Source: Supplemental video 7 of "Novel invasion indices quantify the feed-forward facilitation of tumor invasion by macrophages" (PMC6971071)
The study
The authors develop a bright-field image analysis method to quantify how tumour cell spheroids invade a surrounding gel, and use it to test whether substances released by macrophages affect the invasion and growth of tumour cells.

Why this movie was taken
It is a close-up of the edge region of a spheroid of LLC1 cells (mouse Lewis lung carcinoma) embedded in Matrigel and cultured in RCM, medium conditioned by Raw264.7 mouse macrophages; the macrophages themselves were not added. Supplemental video 6 has the same description; how the two differ is not stated. Single panel, transmitted light, grey scale, no fluorescent marker; some objects are out of focus. The printed clock (hh:mm:ss) runs from 72:45 to 96:00 over 94 frames, which works out at about 15 min per frame (the methods give 30 min for 72 h, so this is unsure). What time zero marks is not stated. No scale bar.

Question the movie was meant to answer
How do individual tumour cells at the spheroid edge behave in the gel over time in macrophage-conditioned medium?

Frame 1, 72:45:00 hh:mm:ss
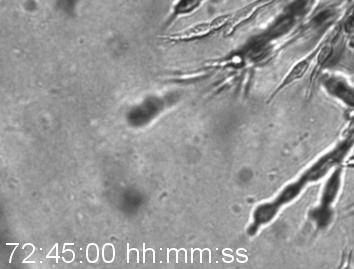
Lewis lung carcinoma cells are already well into invading the Matrigel as this movie opens. The spheroid itself probably lies just outside the field, where the strands converge, and the cell-poor gel ahead is the territory they can still enter. Matrigel is a dense, laminin- and collagen IV-rich basement membrane matrix. To cross it, tumour cells generally extend actin-driven protrusions, grip through integrins, pull the body forward with actomyosin, and either digest a path with proteases or squeeze through weak spots. No macrophages are present, so only their secreted factors, carried in the conditioned medium, can act on the tumour cells; this clip alone, without control medium, cannot show what those factors change.

Invasion here takes two forms. Some cells are slender spindles, such as one whose swollen middle, probably holding the nucleus, tapers into a long process aimed into open gel. Others travel as multicellular strands, with bodies bulging in file like beads and a small knob at the tip, suggesting followers use the leader's track. A thick bundle sprouts several fine processes at its front, as if probing multiple directions. A blurred elongated body farther out may be a detached cell or group, or a strand whose connection lies in another focal plane.

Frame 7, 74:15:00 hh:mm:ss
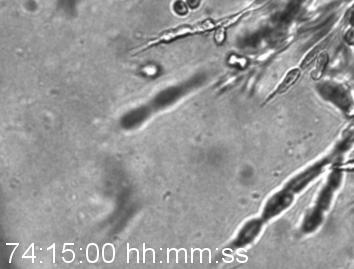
The invading cells are dividing as well as migrating. At the front of the thick bundle, a cell pulls in its process, becomes a refractile sphere by 73:30 and is dumbbell-shaped by 73:45, as expected of mitotic rounding followed by cytokinesis. Near the upper edge, a tapered cell also rounds and is a pair by 74:00. A third cell retracts its paired processes and is compact at 74:15, perhaps entering mitosis, though detachment or death could look similar. Some of the bundle's "probing" processes therefore belonged to individual cells that have now withdrawn them.

Elsewhere, invasion continues. The slender spindle first lengthens its process; then its tip nearly stalls while the cell body slides forward, probably as actomyosin pulls the nucleus toward an anchored front. Its neighbour retracts and curls. The long beaded strand advances, and the blurred body becomes a file reaching back toward the bundle as another cell moves up behind, favouring a multicellular strand over a lone detached cell.

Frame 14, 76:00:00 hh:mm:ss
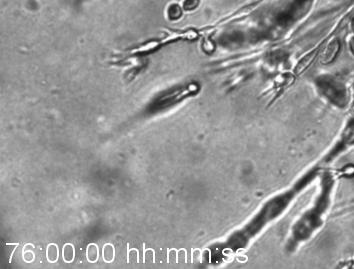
The daughters of the recent division return to invasion almost at once. By 74:30 the dumbbell has separated, and the outer daughter moves onto the rear of the blurred file, stretching along it by 75:45. Rounding thus interrupts migration only briefly here, probably because adhesions re-form along an existing track. The pair at the upper edge, by contrast, stays compact. By 76:00 the small group ends in a blunt rear with no visible link to the bundle, so my multicellular reading holds, but it may now have detached.

The compact cell stays round until 75:00, then by 75:15 a branched cell lies there, beside the upper strand's tip. Respreading argues against death; a division is not resolved. That strand's leader forks its front and pulls clear of its follower at 75:45, but a thin bridge spans the gap at 76:00, suggesting a loose, stretchable contact.

The slender spindle extends one process until 74:45, then shows several tips as a bright cell, possibly the other daughter, settles against it; some tips may be that cell's. The lower strands keep advancing.

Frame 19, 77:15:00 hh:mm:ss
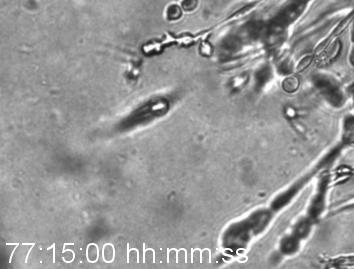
Division now reaches a strand's leader. The upper strand's foremost cell draws in its forked front, becomes a bright sphere by 77:00 and looks dumbbell-shaped at 77:15, as expected of cytokinesis. That strand's advance halts while its leader probably dismantles its adhesions, yet the followers stay in line. The branched cell beside it also compacts, its fate unclear.

At the bundle's front, two associated cells part: one rounds and stays, while a small bright cell leaves it, its longest process pointing ahead across open gel toward the thick lower strand. This favours the view that some of the spindle's tips were that cell's, and the process is probably the front that will pull the body after it.

The blurred file slides outward, widening the gap behind it, and its blunt rear now trails a faint tail. This supports detachment, with rear retraction keeping pace with the front.

In the thick lower strand, the front cells shorten and swell while followers push up behind, stretching a thin neck between bodies. Its neighbour resolves into rounded beads and inches forward, so loosely joined cells can change shape individually without breaking file.

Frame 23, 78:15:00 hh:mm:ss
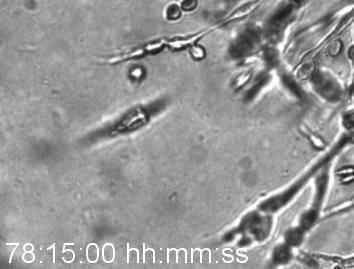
The upper strand's leader resumes invasion soon after dividing. Its front daughter is still compact at 77:30, pushes out a fine forked process by 77:45, and is a long, pointed spindle at 78:15, still in line with its followers. Adhesions and a polarised actin front probably re-form within the hour. The branched cell beside it instead loses its processes and becomes round, its fate still open.

The small bright cell crosses to the thick lower strand. Its process reaches the strand by 78:00 while the body creeps forward less than one cell width; by 78:15 the body has jumped almost two cell widths along that process. Slow creep and then a sudden slide fit a front that first gains a hold, on gel or on the strand, before contraction pulls the rear free.

The detached file lengthens, its in-focus cell sliding forward along it while a dark rear stays put, so rear retraction is not keeping pace now.

The bundle extends new stout processes beside the rounded cell, which turns irregular and granular, then settles against a neighbouring strand's end; blebbing or division could explain this. The thick lower strand's tip breaks into knobs with little net advance, perhaps as its cells re-establish direction.

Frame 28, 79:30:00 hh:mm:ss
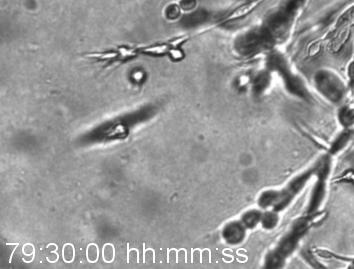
The thick lower strand's front cells round up instead of invading. Their irregular knobs resolve into a file of smooth spheres by 79:30, with two similar, smaller ones behind a larger leader, suggesting a recent division, although cytokinesis is not resolved. The leader still points a process into the gel at 79:15 but has largely withdrawn it at 79:30, perhaps entering mitosis. I therefore doubt my idea that the knobs were cells re-establishing direction.

The small bright cell docks on this strand by 79:00, then re-extends a process back the way it came, so it repolarises without leaving. A spindle beside the neighbouring strand also shortens against it; such tracks probably offer grip or an opened path.

The upper strand keeps advancing: its front cells branch into several tips while their link to the rear spindle thins to a thread. The cell beside it has been round for about two hours, making an ordinary mitosis less likely. In the detached file, the in-focus cell slides forward although the front barely moves.

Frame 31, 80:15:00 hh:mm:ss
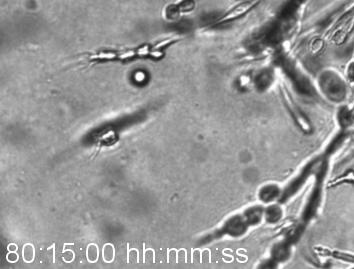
The small bright cell that had docked on the thick lower strand now changes direction and leaves it. Its process lengthens until it reaches the bundle's front at 80:00, and by 80:15 the blunt, bright rear has let go of the strand. Front extension before rear release fits a new anchor forming before actomyosin pulls the tail free, and corrects my reading that it repolarised without leaving.

The thick strand's leader also resumes invasion: its process regrows by 79:45 and becomes a long, stout front, arguing against my suggestion that it was entering mitosis. Several followers remain round, so the leader can probe while they stay compact.

In the upper strand, cell bodies bunch up while fine processes reach ahead. The detached file sends a faint extension forward, and its in-focus cell sprouts thin processes into the gel. The isolated cell beside the upper strand becomes a smooth sphere, losing its last visible process; prolonged mitotic arrest, quiescence or death all remain possible.

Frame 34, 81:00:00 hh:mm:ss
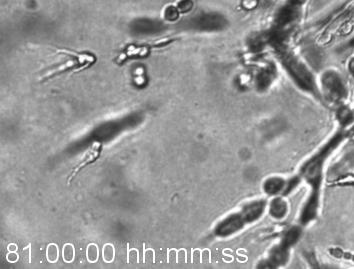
The upper strand breaks up as its leader escapes. At 80:30 the front cell stretches long processes into the gel while still joined to its followers; by 80:45 it has let go, its blunt rear drawn forward, and the followers shorten into a clump. Probably leader traction exceeded the weak cell–cell contact. The spindle behind them also releases and apparently rounds up near the upper edge, perhaps entering mitosis.

The isolated sphere becomes a two-lobed pair at 80:30 and stays so, as expected of division. This corrects my doubts: its roughly three compact hours probably included rounding before mitosis or a slow mitosis.

In the detached file, the in-focus cell lengthens one process and then stretches its body along it, so it is leaving the file's track. The small bright cell retracts into the bundle's front and can no longer be distinguished. The thick strand's leader withdraws its process again by 81:00, while a cell body swells at the fork behind it, so this strand gains no ground.

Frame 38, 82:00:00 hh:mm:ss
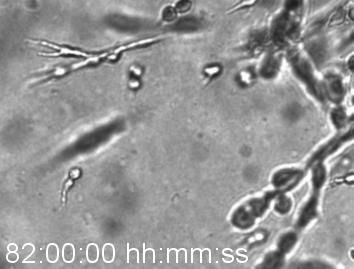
The upper strand re-forms as its followers catch their leaders. By 81:15 a thin process bridges the gap from the clump to the leading pair of branches. The leading group then splits: at 81:45 its forked upper cell stands clear while the lower branch lines up with the followers as one long, slender file, and by 82:00 the forked cell touches that file again. The clump has nearly drawn out by then, probably because followers use the leaders' track and adhesions. These contacts therefore break and re-form within an hour, and the "escape" was brief.

Two other cells do disperse. The in-focus cell leaves the detached file by 81:15; its rear then rounds and slides down the process it had laid ahead, a front-anchored, rear-pulled cycle. A small bright cell emerges from the bundle's front at 81:30 and is free in the gel by 81:45, probably the one I lost sight of there.

The thick lower strand instead loses ground: its leader briefly re-points at 81:30, then rounds and draws back, perhaps because cortical tension outweighs its grip on the gel. The isolated pair has still not spread, so daughters here resume invasion at different speeds.

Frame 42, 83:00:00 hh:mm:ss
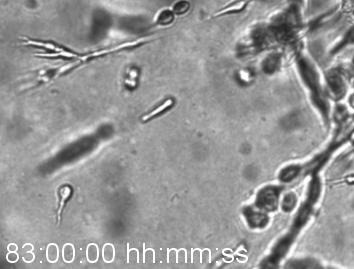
The thick lower strand breaks behind its front cells, probably because contraction outweighs a weak cell–cell link. At 82:15 a dark neck still joins them to the stalk; by 82:30 it has parted, and by 82:45 its remnant is drawn into the front cells. They stay in the gel as a compact group, turning knobbly at 83:00, so the break is not itself an advance. Meanwhile the neighbouring branch changes from beads on thin necks into a smoother, thicker cord, suggesting that its cells elongate and close up; followers from the shared stalk may now be feeding it.

The freed small cell is the fast invader. It extends a process by 82:15, becomes a rod by 82:30 and keeps travelling toward the detached file's rear, the body following its front. The cell that left that file keeps sliding down its own process as the tip extends. The file itself also advances, its rear rounding into a knob, whereas the isolated pair stays compact.

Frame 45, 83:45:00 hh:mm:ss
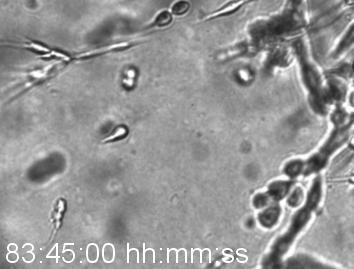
The detached file now separates. By 83:15 its rear knob has parted from it and stays where it was, so this is probably a rear cell left behind, while the file's back draws up toward a front that gains little ground. By 83:45 the file is a short, blunt body; contraction is outpacing protrusion, probably after the link to the slower cell gave way.

The fast small cell catches this straggler by 83:30, its body sliding into its front. By 83:45 it points a new process past the straggler along the line the file had taken. Reuse of an opened track fits, though the two lie at different focal depths and may not touch.

In the thick lower strand's broken-off group, two lumpy bodies resolve into three rounded cells; division or separation of overlapping cells could explain this. Followers swell behind the stump, and the group tapers back to almost meet it, so the break may be temporary. The upper strand's leaders keep extending, and a new process leaves the bundle's front.

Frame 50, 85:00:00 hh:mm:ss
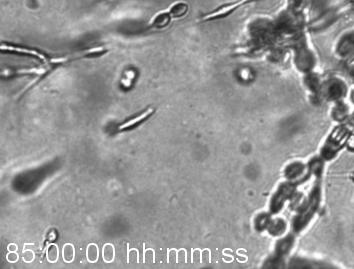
Reversal of polarity, not steady outward travel, marks this interval. The fast small cell keeps its leftover process beyond the straggler until 84:15, then by 84:30 extends from its blunt end, and at 85:00 is a rod aimed back the way it came. That corrects my idea that it would follow the file's track. The short file advances its body but grows a tapered tail backward after 84:30, perhaps a second protrusion competing with the front.

The thick strand's broken-off cells regain order: they line up by 84:15, and two bodies merge into one elongated profile reaching back to the stump, so the break is closing. The front cell is round at 84:30, two-lobed at 84:45 and two smaller spheres at 85:00, as expected of division, though overlap remains possible.

The neighbouring cord and the bundle's shaft become beaded again, so the smooth cord was transient, perhaps because contractility rose. The upper strand still advances, drawing its rear forward, while both daughters of the isolated pair stay unspread.

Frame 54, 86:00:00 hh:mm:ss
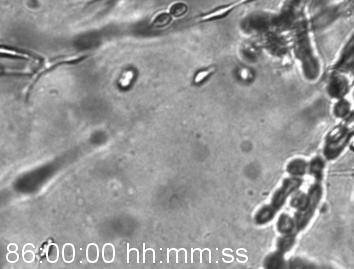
The fast small cell completes its reversal and migrates back toward the bundle. It leaves the straggler by 85:15 and advances in each frame, its process leading and its body swelling and shortening behind, so traction persists without the long rod shape. Probably the reversed front–rear axis is now stable.

The detached file meanwhile rebuilds its broken link. Its rear tail lengthens while its body holds place, and the straggler moves forward after 85:30, until they nearly meet at 86:00. That tail is thus more likely a reconnecting process than a rival to forward invasion.

The bundle's shaft changes from beads to a smooth, blunt column: its end cell leaves a neighbouring sphere by 85:45 and aligns with the cell behind, suggesting stronger contact and elongation. In the thick lower strand, the two front spheres part, one elongating in file and the other lying against the neighbouring cord. This favours division over overlap, without outward gain.

The upper strand's rear still slides forward; the isolated pair stays compact.

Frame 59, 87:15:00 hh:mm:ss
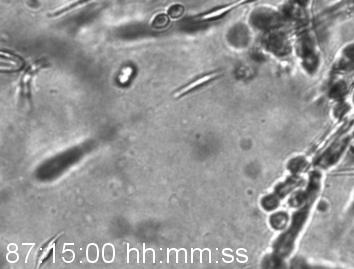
The fast small cell reverses again, so its axis was not stable as I had suggested. It nears a rounded cell by the bundle, then from 86:30 sends a process back toward open gel; by 87:15 its whole body has become a rod shifted that way. A competing front probably took over, with contact as a possible trigger. The rounded cell looks granular by 87:15; blebbing, death or focus could explain this.

The detached file re-forms by giving up ground. The straggler closes in until 86:45, and the file's outer end draws inward into a short, blunt body, so contraction and rejoining outweigh invasion.

In the thick lower strand, the front cell rounds and retreats while the neighbouring cord smooths into a continuous column, leaving a sphere at its side. Behind them, a stalk cell elongates and fine parallel processes reach toward the rounded cells, probably followers advancing along the track.

The bundle's column sharpens its blunt tip from 86:30, while large rounded bodies swell beside it. The isolated pair remains unspread.

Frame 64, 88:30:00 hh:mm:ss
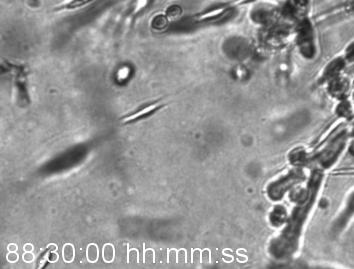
The fast small cell now invades outward steadily. It advances as a spindle in nearly every frame, dragging a thin rear process, and approaches the detached file's tail by 88:30, so the front that won the last reversal still leads. The file also renews invasion: its blunt outer end tapers into a faint process into the gel while its body hardly advances, probably protrusion before traction.

Another cell disperses from the stalk behind the lower strands. A dark body emerges beside it by 87:45, is free by 88:15 and elongates into open gel by 88:30, although defocus hides its contacts. Nearby, a stalk cell extends stout processes and then draws them back, so probing need not lead to departure.

Elsewhere, contraction prevails. The bundle's column shortens and blunts after 88:00, and the neighbouring cord's end becomes a bulb. The thick strand's front cells instead join into one smooth profile, suggesting tighter contact, while the sphere beside them becomes smaller and lumpier, with blebbing or division possible. The granular cell near the bundle regains a bright centre by 88:30, which favours passing blebs or a focus change over death so far.

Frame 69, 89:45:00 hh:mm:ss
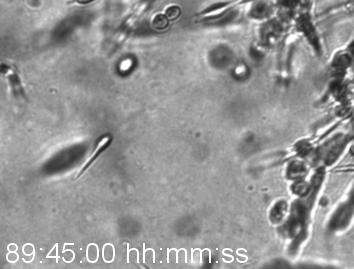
Protrusion regains the lead at several fronts after the recent contraction. The fast small cell pulls in its rear and is short and compact at 89:00, then sends a thin process along the detached file's flank while its blunt body barely moves through 89:45. Rear release thus precedes the new front, perhaps steered by contact or the file's track, though focal depth leaves touch unproven. The file draws in its tail and its faint leading process, so its last protrusion brought no advance.

The neighbouring cord drives a pointed tip past its terminal bulb, and the bundle's column sharpens after 89:00. A stalk cell again extends long parallel processes, while the dispersed dark cell keeps moving into the gel, becoming shorter.

The thick strand's joined front cells shrink back into a rounded mass, so their tighter contact was brief. The lumpy sphere beside them becomes oval but does not divide. The once granular cell near the bundle is smooth and refractile again from 89:00. The isolated pair now shows a single oval outline, so its daughters may lie over one another or may never have fully separated.

In the deeper gel, an elongated body splits into two rounded ones by 89:00 that move apart, suggesting division or separating neighbours.

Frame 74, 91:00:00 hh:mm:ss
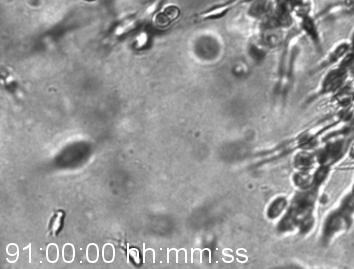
The fast small cell goes on invading alone. It slides off the detached file's flank into open gel, process first, and advances in every frame until 90:30; by 90:45 it is short and stubby and slows, probably because its rear catches up before a new front anchors. This weakens my suggestion that the file's track steered it. The file, left behind, shortens into an oval, so contraction still outweighs protrusion.

The isolated cell, compact for about ten hours, now moves. It stretches by 90:30, becomes angular and shifts about two cell widths toward the rounded pair at the upper edge by 91:00. It shows no clear process, so a hidden protrusion or a pull through gel or neighbours could carry it; either way it is not stranded.

The neighbouring cord withdraws its pointed tip by 90:15 and ends in blunt lobes, making that protrusion another unstable probe; the oval cell beside it smooths but does not divide. The thick strand's front cells stay round, whereas the tip of a separate strand behind the cord rounds at 90:15, then elongates and points outward by 91:00, probably rebuilding a polarised front.

Stalk cells lengthen their parallel processes. The rounded cell near the bundle dwindles to a small faint body at 90:45, through collapse or loss of focus. In the deeper gel, the two separated bodies converge again, so their parting does not establish division.

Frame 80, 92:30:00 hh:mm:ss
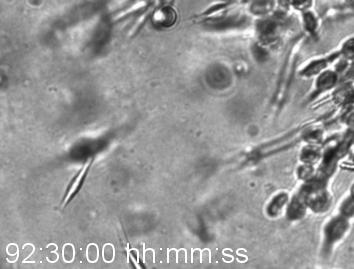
The fast small cell rebuilds a front and reverses once more, so its solitary outward invasion ends. It stays stubby until 91:15, narrows toward the detached file at 91:30, then travels back as a slender spindle whose tip overlaps the file's flank by 92:30; different focal depths leave contact unproven. Another isolated cell at the field edge likewise changes from stubby to spindle with a fine process. The file grows a tail back toward the spheroid and its body shifts that way, so it is losing ground.

Stalk cells hold their parallel processes, and a swelling appears near the tips by 91:45, with fine forks beyond it. This may be a cell body that has moved down the track, although focus could contribute. The neighbouring cord's lobes round and draw back instead, so protrusion still fails there.

The isolated cell keeps moving and by 91:45 overlaps the rounded cells at the upper edge, the pair born there by 74:00 and still unspread. That pair's two outlines have themselves slid together by 91:30 and show as one. Stacking along the viewing axis is likelier than fusion. Respreading is therefore not a sure sequel to division here, and a round cell can still be displaced.

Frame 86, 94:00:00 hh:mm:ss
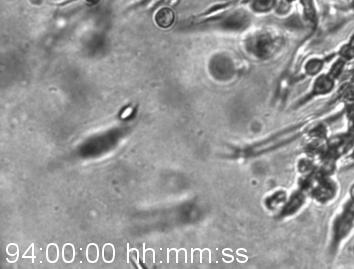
Protrusion finally turns into advance at the neighbouring cord, where earlier probes failed. The end cell beside the oval cell pushes out a nub by 92:45 and a blunt, knob-tipped process by 93:15. From 93:45 its body narrows and slides into that process, so the front probably held its grip while actomyosin pulled the rest forward. The oval cell stays put.

The fast small cell crosses the detached file without stopping. Its body moves ahead along the file's flank while a long rear tail remains until 93:15; by 93:30 the tail has been drawn in, and by 94:00 the cell is short and compact beyond the file's spheroid-facing end. Neither cell carries the other along, so firm adhesion is unlikely. The file's own tail fades to a stub.

The parallel stalk processes show clearer forks, but their swelling gains little ground. Nearer the bundle, one pointed cell rounds while its neighbour extends a long process. A granular body separates from the cells above, possibly blebbing or dying.

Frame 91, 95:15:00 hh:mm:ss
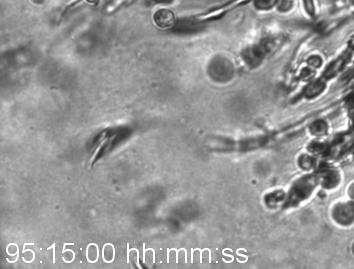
Cell bodies now catch up with processes that had already gripped the gel. The parallel stalk processes finally gain ground: their swelling becomes a thick segment from 94:45, the forks move outward, and the paired strands behind narrow to a thin tail. A cell probably anchors at the forks and draws its rear forward. At the neighbouring cord, the end cell's body fills out its process by 94:45 but the tip does not advance, so this is body transport, not fresh protrusion.

The fast small cell reverses again, elongating at 94:15 and sliding back over the detached file to point a slim tip outward by 95:15. The file grows another faint tail toward the spheroid.

At the spheroid-facing edge, a spindle shortens and is a smooth sphere by 95:00, perhaps entering mitosis. Near the bundle, a rounded cell becomes pointed and then two small spheres; that order makes overlap or fragmentation as plausible as division. The granular body grows more ragged, favouring death, though focus may contribute.

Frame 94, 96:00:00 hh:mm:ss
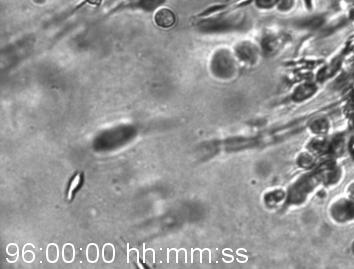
The front of the fast small cell wins again, carrying it off the detached file's flank into open gel. By 95:30 it is a thick rod clear of the file; then it shortens and slows through 96:00, probably because its rear catches up before a new front anchors. The file hardly moves, with only its faint spheroid-facing tail lengthening.

The parallel stalk processes keep advancing: forks and thick segment shift outward together, so front anchorage and rear traction remain coupled.

Near the bundle, the two small spheres sprout several fine parallel processes by 95:45. Such respreading argues against my fragmentation option and favours living daughters or overlapping neighbours. The ragged granular body resolves into a rounded cell and a granular remnant, so I was too quick to favour death for all of it.

At the spheroid-facing edge, the smooth sphere elongates at 95:30, then rounds again; cytokinesis is unresolved.

The movie thus ends with invasion as repeated probing, reversal and intermittent advance; without control medium, the macrophage factors' contribution stays open.

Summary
Lewis lung carcinoma cells cross Matrigel by extending a process, anchoring it, then drawing body and rear forward, probably through integrin grip and actomyosin contraction. At 72:45 they invade mainly as beaded multicellular strands and slender spindles. Division interrupts this only briefly for some cells: daughters at the bundle's front (73:45) and the upper strand's tip (77:15) soon move again, but a pair born at the upper edge (74:00) never visibly spreads. The upper strand keeps advancing, losing and regaining contact between its cells at 80:45–82:00, and reaches the field edge by 83:45. The thick lower strand does not: its front cells round by 79:30, break off at 82:30, reconnect and retreat. The neighbouring cord advances past it, then also draws back. Meanwhile one small cell frees itself from the bundle by 81:45 and repeatedly reverses direction. By 96:00, clumped cells occupy the lower strands' base, while parallel stalk processes and a few single cells still press outward. Probing is frequent; lasting advance is rare.

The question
The movie answers descriptively. Edge cells in macrophage-conditioned medium behave individually: they invade in file (72:45), round and divide (73:30–74:00, 77:00–78:15), break and re-form contacts (80:45–82:00), disperse (81:45, 88:15), reverse (84:30, 86:30, 91:30, 94:15) or retreat (79:30 to 96:00 in the lower strands). Neighbours in the same gel differ, so the medium does not impose one behaviour. This clip has no control, but the study's whole-spheroid movies give context: in complete medium the spheroid keeps a compact, bumpy edge with few outgrowths through 98:00, whereas in conditioned medium (apparently this same spheroid) long strands and single cells fill a fringe roughly five times larger in area from 74:00. That fits secreted macrophage factors promoting invasion, though one spheroid per medium cannot prove it or name the factor. Focus, overlap and cells crossing the field edge leave some divisions, contacts and fates uncertain.

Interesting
1. The fast small cell repeatedly swaps front and rear, often near other cells. Competing protrusions or contact could drive this. Reversal is certain, its trigger is not. Test by imaging Rac activity in 3D and comparing reversals with and without contact.

2. Cells appear to pull the gel itself. A speck beside the lower strands shifts toward the spheroid by about two cell widths over the movie, while two farther specks shift half a width or less, so whole-field drift cannot explain it. The shift begins by 75:00, while the strands still advance, so it is not only a result of later rounding and retreat. In other work, beads near fibrosarcoma spheroids in collagen move inward, much less when ROCK or myosin II is blocked (PMC4791242). Few specks could be followed. Test with embedded beads and the same inhibitors.

3. Some daughters respread within about an hour, but others do not. The upper-edge pair stays rounded until its outlines overlap at 91:30. The isolated cell that became two-lobed at 80:30 is a single oval by 89:00, so overlap or incomplete division is possible; yet it then travels about three cell widths to that pair by 92:00 without a visible process. Poor adhesion, arrest or passive pulling could explain this; my confidence is low. Test with nuclear, cell-cycle and caspase reporters.

